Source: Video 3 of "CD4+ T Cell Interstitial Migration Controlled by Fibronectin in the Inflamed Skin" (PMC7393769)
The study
The authors use intravital multiphoton microscopy of the ear dermis of anaesthetised mice to ask whether the matrix protein fibronectin matters for how Th1 effector T cells move through inflamed tissue. They inject pUR4, a peptide that blocks fibronectin matrix assembly, or a control peptide, III-11C, into the ear skin.

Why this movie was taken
It is the control-peptide movie, paired with a pUR4 movie. OVA-specific Th1 cells (green, Kaede) were transferred into mice, which received III-11C in the ear before and after immunization there with ovalbumin in Freund's adjuvant; imaging was on day 3. Blue is second harmonic generation, marking fibrillar collagen. Left panel: distal to the injection site; right: proximal, in the same ear. Elsewhere the paper identifies large bright structures surrounded by areas without collagen signal as hair follicles with autofluorescent hairs. Stacks 60 µm deep were taken about every minute; the printed clock runs from 0:00:00 to 0:17:12 (caption: 30 min). Scale bar 100 µm.

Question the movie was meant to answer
How are Th1 cells distributed, and how do they move, near and far from a control-peptide injection?

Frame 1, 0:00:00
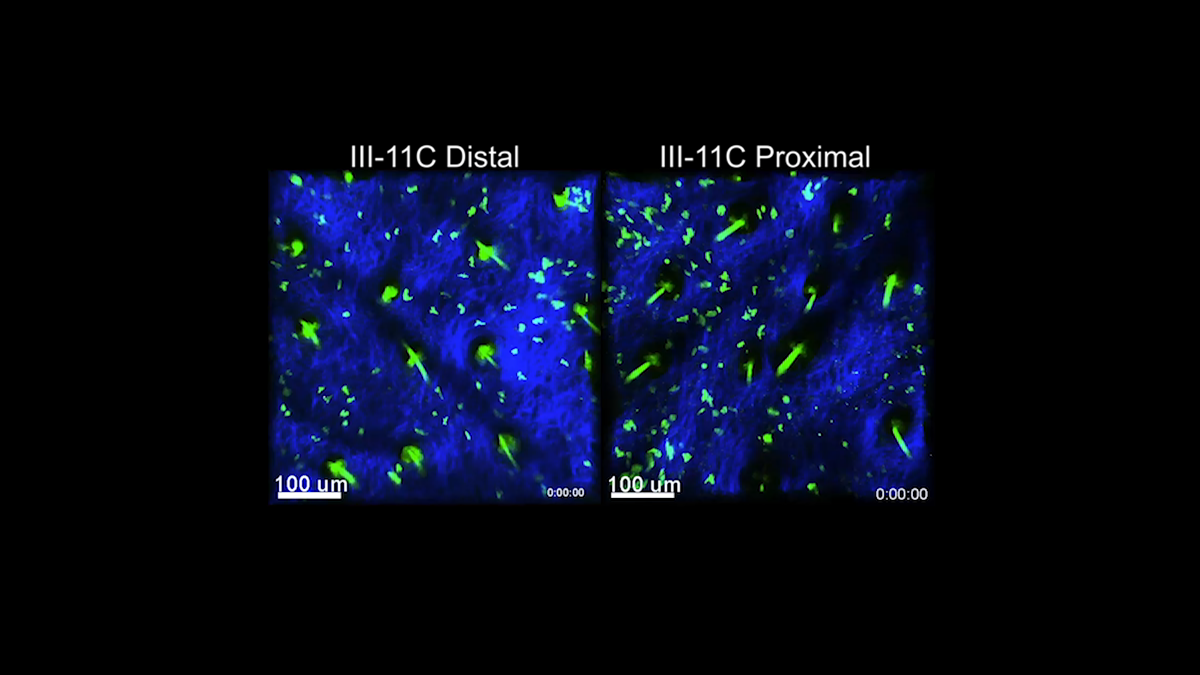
Three days after immunization, the ear dermis already holds many Th1 effector cells, both near the III-11C injection and farther away. The Kaede-labelled cells lie singly and in loose groups among a weave of fibrillar collagen, seen by its second harmonic signal. The much larger bright rods are probably autofluorescent hairs, since most sit in or beside collagen-poor pockets where follicles interrupt the dermis, so they should not be counted as T cells.

From other work, effector T cells leave inflamed vessels and crawl through the interstitium in an amoeboid way, scanning for antigen-presenting cells (PMC5063845). Inflammation also spreads fibronectin across the dermis, and effector T cells in skin carry αv integrins that can engage the matrix (PMC5063845). Fibronectin is unlabelled here, so its fibrils cannot be seen. III-11C should leave fibronectin assembly intact, making this the baseline for pUR4: if the peptide injection itself has little effect, Th1 cells should be spread and moving similarly in both regions.

At this moment neither region is depleted of cells. The proximal field holds more, roughly 130 countable bodies against about 95, but unevenly: about half lie along one side, dense in both of its corners, and few on the opposite side. Distal cells are spread more evenly in small groups. Many cells are elongated or irregular, a shape consistent with crawling, while others are round. One time point cannot show speed, and cells at different depths may overlap in projection.

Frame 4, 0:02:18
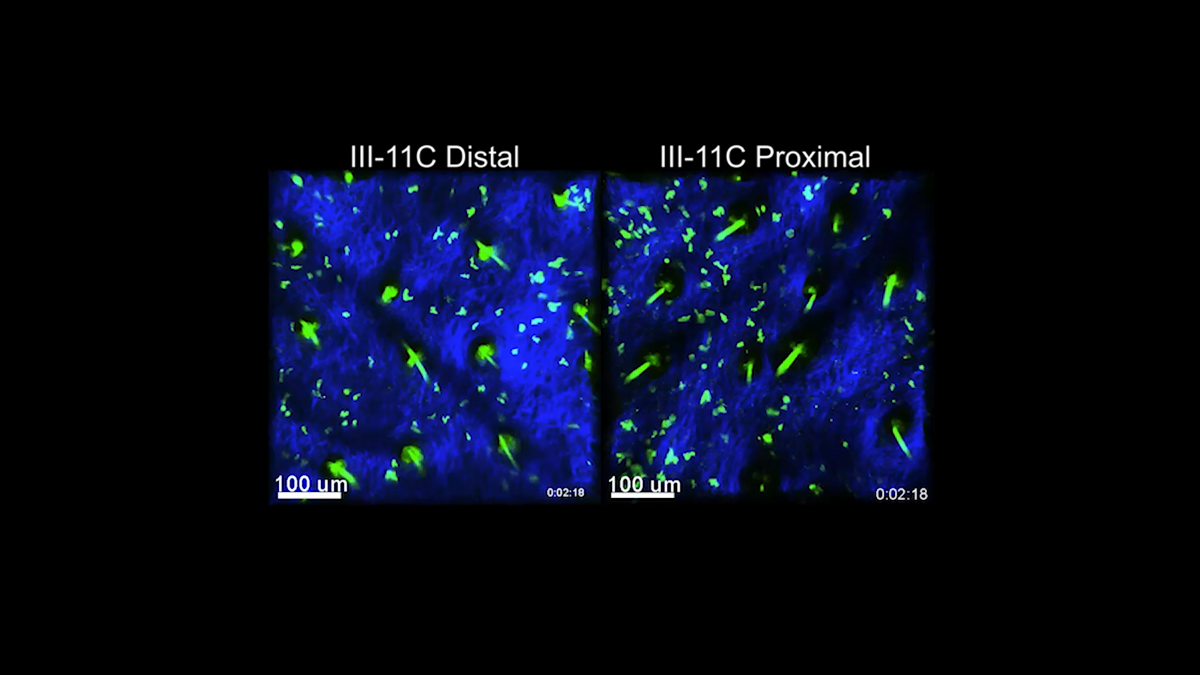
Th1 cells are crawling in both regions, individually rather than as a stream. In about two minutes some shift by 10 to 20 µm, a cell length or more, while hairs and collagen stay in place, so tissue drift cannot explain it. That is roughly 5 to 9 µm per minute for the fastest. Near the injection, an elongated cell by the crowded corner advances and compacts, and others stretch or turn. In the distal dermis, one cell near a hair at the field's edge and another in open collagen each move about 16 to 18 µm.

These shape changes fit amoeboid migration, probably with actin pushing the front forward and myosin contraction drawing in the rear. Motility is mixed: many cells change shape with little net displacement, and a round cell beside a proximal follicle does not move. Such cells could be paused, engaged with an antigen-presenting cell, or dying. Another proximal cell shows how a mobile cell can slow: it apparently covers about 16 µm in the first minute, then becomes more compact and moves only about 5 µm in the next.

The overall distribution is unchanged, and neighbouring cells show no shared direction. This interval is too short to compare speeds between regions.

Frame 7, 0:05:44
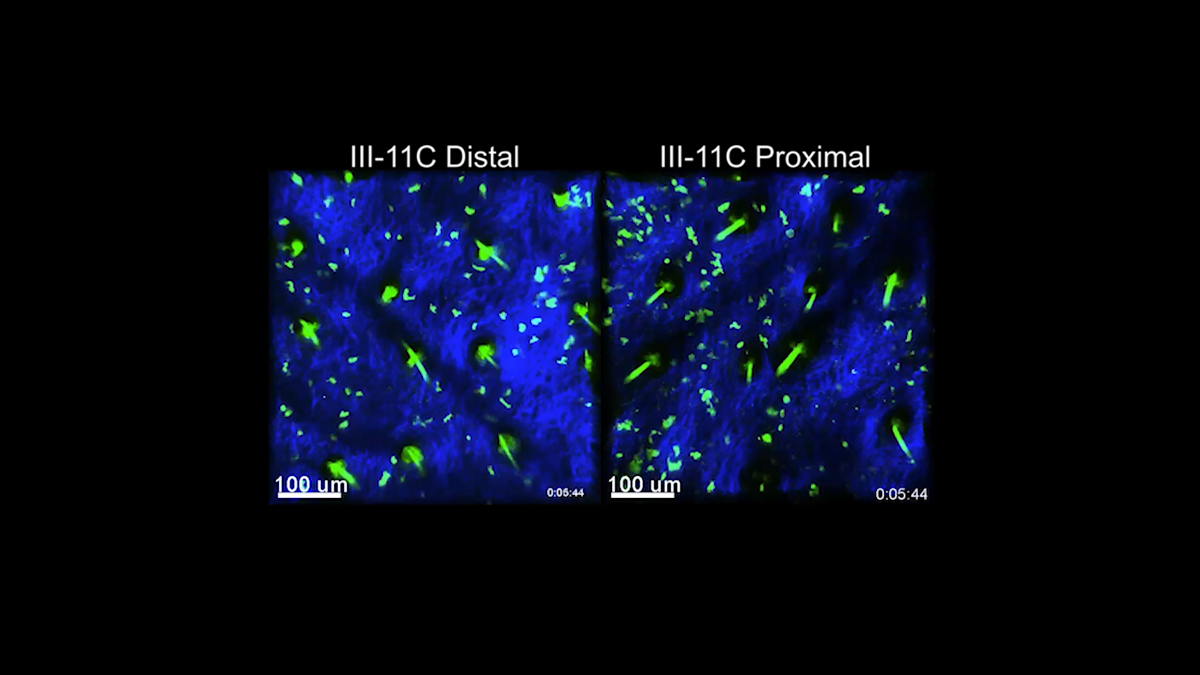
Th1 cells are still crawling in both regions, in a stop-and-go way. Near the injection, a cell in the middle of the field, apparently the same one throughout, covers about 15 µm in the first minute, then slows and mostly changes shape. Nearby, two cells close in on a third and remain against it for the last minute or so.

Such pausing and gathering could reflect cells stopping to inspect an unlabelled antigen-presenting cell, where T-cell receptor signalling can slow migration. Local matrix or chemokine cues could also explain it, and in projection, touching cells may lie at different depths.

The round cell by the proximal follicle, and another farther into the dermis, have not moved since the recording began, nearly six minutes, so a brief pause is less likely and prolonged arrest or death more so. The cell that had just slowed near the first of these has now rounded up and stopped, so a round, still cell need not be a dying one. In the distal dermis, cells regroup within collagen-rich tissue, so dense collagen is no complete barrier. Neither region empties or fills.

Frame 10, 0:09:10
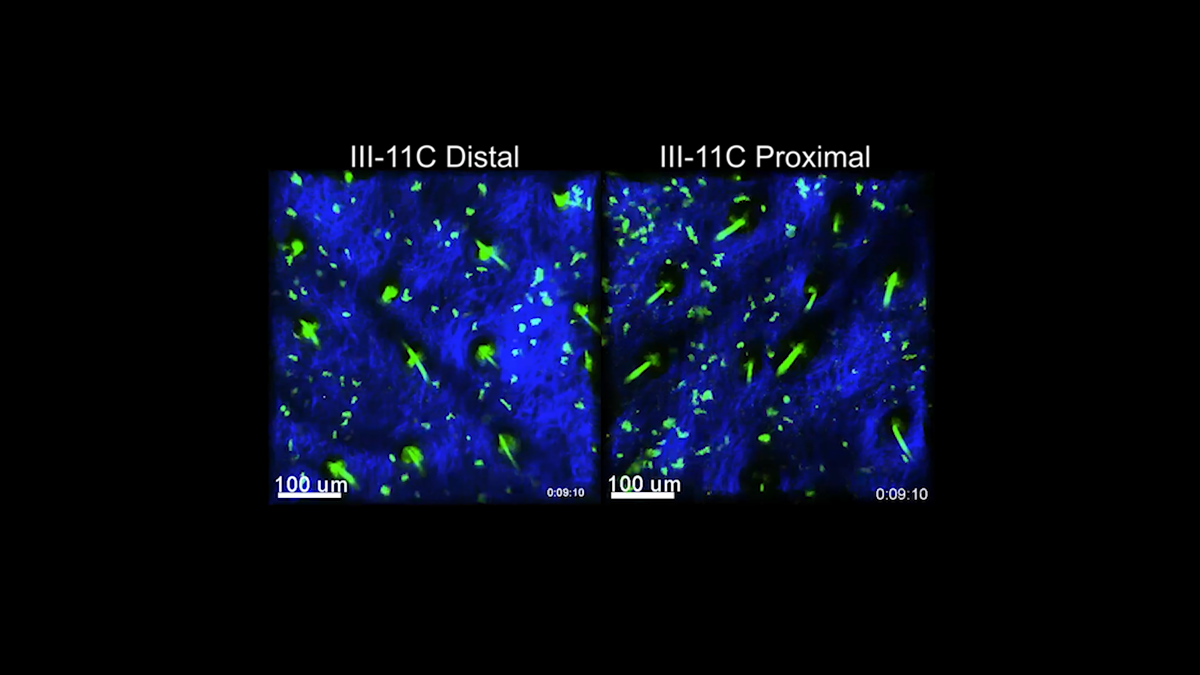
Individual Th1 cells keep crawling and pausing, and contact does not hold all of them. Near the injection, one cell leaves the group of three and travels about 25 µm over the interval, passing a round, still cell and coming to lie against another, while the rest of the group remains. This weakens lasting arrest on an antigen-presenting cell for the one that left, although brief, unproductive contacts or overlap in depth would look the same. The cell that had paused in mid-field also moves on, by about 10 µm in a minute, so its stop was temporary.

Another Th1 cell stretches, bends and appears to slide about 30 µm along the rim of a follicle's collagen-poor pocket. A thin neighbour comes the opposite way along the same rim until the two can no longer be told apart. Opposed paths suit guidance by the tissue boundary better than a gradient pulling both one way, though a follicle-derived chemokine could still hold cells there. From other work, CD4+ T cells in mouse skin gather with antigen-presenting cells around follicles, partly through CCL5 (PMC4866325). Nearby, a long profile keeps its shape but makes no headway, so elongation alone is a poor guide to speed.

The round cell by the other follicle has now been still for about nine minutes, favouring stable arrest or death. In distal dermis, cells also shift and reshape. Both regions remain populated, with no shared direction.

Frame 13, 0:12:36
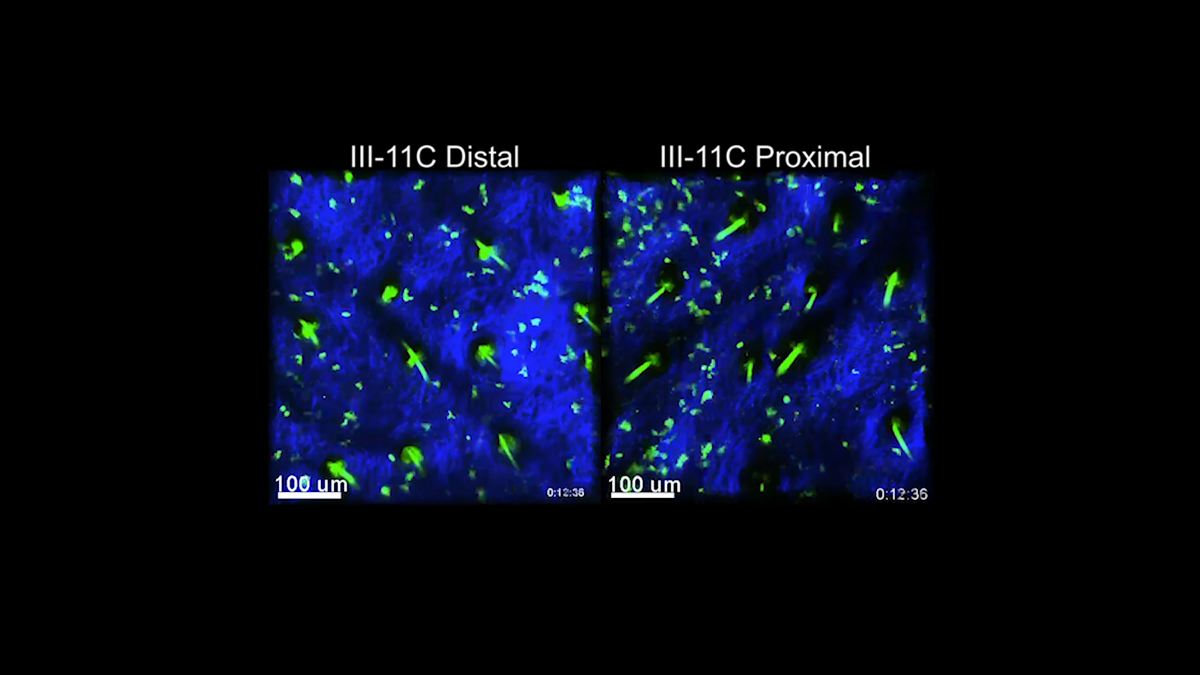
Th1 cells keep searching locally, and the contrast between cells that leave contacts and those that hold them is sharper. Near the injection, a touching pair stretches and comes apart. One, apparently the cell that earlier left the group of three, moves about 15 µm within two minutes, then slows to mostly shape changes, while its former neighbour stays where it was, which argues against stable adhesion between them. By contrast, two nearby clumps keep their place while their outlines shift. Those cells may be held by an unlabelled antigen-presenting cell, or simply confined by the matrix.

One or more cells move against the round cell deeper in the field, which has held its position for over twelve minutes, and another edges about 15 µm along a follicle rim. The round cell at that follicle has been still just as long. On the next follicle's rim, the two merged cells resolve again: a small body remains near the meeting point, while a long profile reaches the still cell at the far end of the rim. They have probably passed or traded places, though which is which cannot be told. The long, stalled profile close by resolves into two bodies, so it was probably two cells in line.

Distal cells also regroup within dense collagen. These local moves leave both regions populated, with no shared direction of travel.

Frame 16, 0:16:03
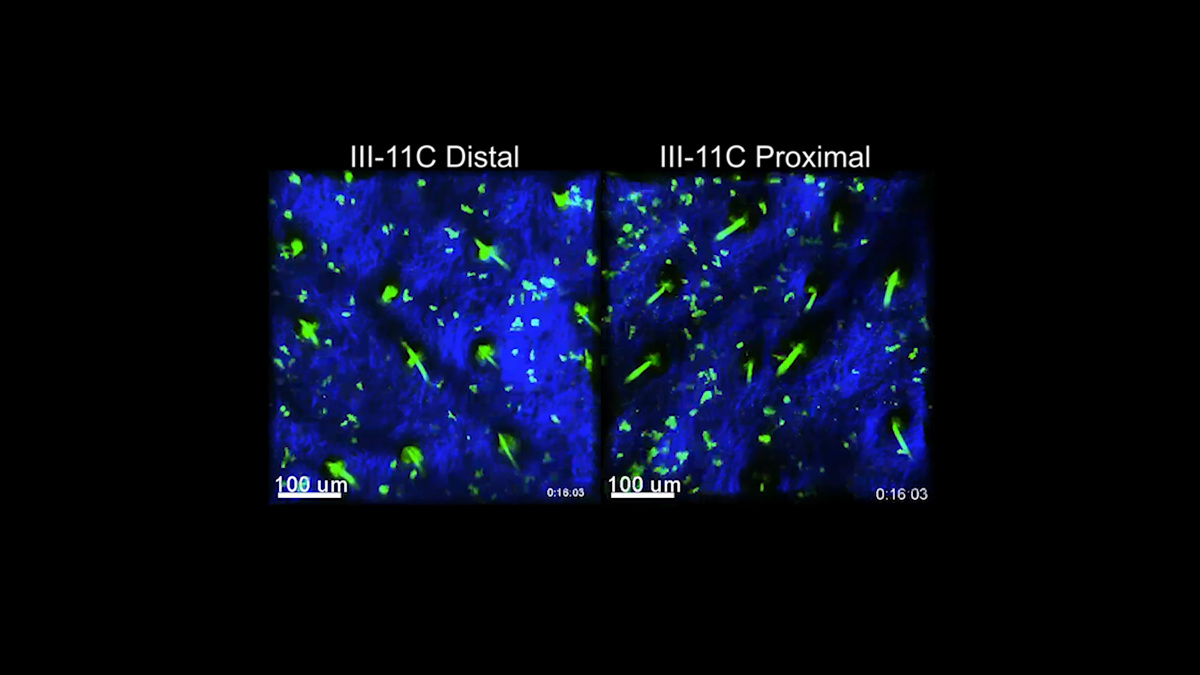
Th1 cells still explore by short bursts, and distal dermis now gives a clear example. Within densely collagenous tissue, one cell travels nearly 40 µm, covering most of it in the first two minutes and then slowing to about 5 µm in the last. It remains compact or slightly elongated, so it is probably squeezing through gaps between fibres. Just above, a tight cluster loosens into separate bodies while a nearby cell stays put, so mobile and stationary cells share the same matrix.

Near the injection, a long arrest appears to end. The round cell deep in the field, still since the recording began, elongates soon after another cell reaches it, then shifts about 10 µm and joins a changing cluster. It was therefore probably alive and paused rather than dead, perhaps released or stirred by its neighbour, although the timing could be chance and cells overlap there. In the crowded tissue below, a profile lengthens to about 40 µm and shortens again with little net progress. It lengthens as a smaller body joins it, so it may be two cells briefly in line. Another cell becomes visible and then holds position, perhaps having crawled in from another depth. The round cell by the follicle has now been still for about sixteen minutes, so arrest or death still fit it.

Both regions remain populated, as expected if the control peptide leaves migration intact.

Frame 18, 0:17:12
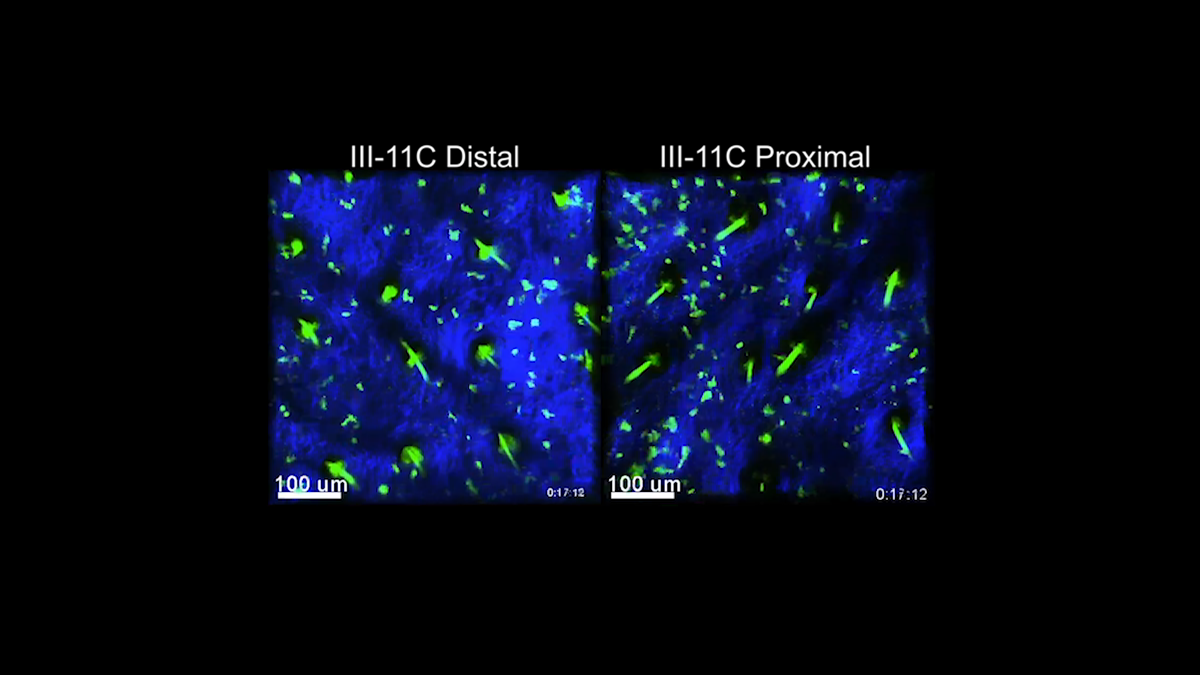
In this last minute, most Th1 cells remodel their bodies in place while a minority take longer steps, much as in earlier minutes. By the crowded region near the injection, a round cell stretches to over 20 µm, while deeper in the field a small cell shifts about 7 µm and compacts. This fits amoeboid crawling, probably alternating actin-driven protrusion with myosin-driven contraction, although stretching need not lead to advance.

Just beyond that compacting cell, a small round Th1 cell appears where none was visible, and others appear nearby. They probably came from another depth, since no neighbour has clearly left a matching gap. The nearby clump keeps its place, now with a gap between its members. The round cell by the follicle has not moved in the whole seventeen minutes, so arrest or death remain the best readings.

In distal dermis, the cell that had just slowed in dense collagen moves about 15 µm again, so its slowing was a pause, and a second body below it probably shifts about 20 µm.

Over the whole recording, both regions stay populated and contain motile and stationary cells. Mean frame-to-frame movement is about the same, roughly 2.6 µm per minute near the injection and 2.7 farther away, with no net drift of the population. That fits a control peptide with little effect on migration, though one field each and linking in projection cannot prove equality, and whether fibronectin matters requires the pUR4 movie.

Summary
Th1 effector cells patrol inflamed dermis by amoeboid crawling, probably through actin-driven protrusion and myosin contraction, within a collagen scaffold broken by hair follicles. At 0:00:00 they already occupied both regions, singly and in loose groups; about half of the proximal cells lay along one side of that field. By 0:02:18 some cells had shifted 10 to 20 µm while hairs and collagen stayed fixed, so the cells were moving through the tissue. Movement was stop-and-go: a proximal cell covered about 15 µm in a minute, slowed (by 0:05:44) and moved on again by 0:09:10. Another slid about 30 µm along a follicle rim while a thin cell came the opposite way (by 0:09:10). A touching pair separated by 0:12:36, while nearby clumps held their place. By 0:16:03 a distal cell had travelled nearly 40 µm through dense collagen, and after a pause it moved again at 0:17:12. Long arrests differed: one round cell beside a proximal follicle never moved in seventeen minutes, whereas another, still until 0:12:36, then elongated and shifted. At 0:17:12 both regions remained populated, with no shared direction. Such local searching could bring Th1 cells to antigen-presenting cells, which are unlabelled here.

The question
Largely answered for this one ear. Th1 cells are spread through both regions, unevenly, and the dermis near the III-11C injection is not depleted: about 130 countable bodies there against 95 distally at 0:00:00, and about 115 against 85 at 0:17:12. Both regions contain crawling, reshaping and stationary cells. Mean frame-to-frame movement is similar, about 2.6 µm per minute proximally and 2.7 distally, and most cells in each region move less than 2 µm per minute while about a fifth exceed 5. Movement is individual and intermittent, with no net drift of either population. This fits a control peptide that leaves distribution and motility largely intact. It does not prove that densities or speeds are equal, since cells overlap in projection, change depth and were linked only from frame to frame in one field per region. Fibronectin's role needs the pUR4 movie.

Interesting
1. Stopping seems to have more than one form near the injection. Some clumps keep their place while neighbours leave contacts (0:05:44 to 0:17:12); one mobile cell rounds up and stays put from about 0:03:26; and a round cell still for over twelve minutes moves after another cell reaches it (0:12:36 to 0:16:03). Antigen-presenting cells or confinement could hold them; in the companion III-11C movie with CD11c+ cells labelled, some Th1 cells touch such cells. The arrests are clear, the apparent release less so, and the causes are guesses. Labelled antigen-presenting cells, a calcium reporter and MHC class II blockade would test them.

2. Two Th1 cells travel toward each other along one follicle rim (by 0:09:10), and another edges along a different rim at 0:12:36. Opposed paths favour guidance by the tissue boundary, though a follicle-derived chemokine such as CCL5, linked to perifollicular clustering of CD4+ cells in other work (PMC4866325), could keep cells there. Confidence is low, with so few cells seen in projection. Three-dimensional tracking against randomised paths, then chemokine blockade, could separate these.

3. Mobile and stationary cells share densely collagenous distal tissue (0:16:03), so collagen density alone probably does not set speed. The coexistence is moderately certain; gap size, integrin use or activation state could explain it. Local fibre architecture could be correlated with three-dimensional tracks while fibronectin is labelled or αv integrins are blocked, with a viability dye to exclude dying cells.

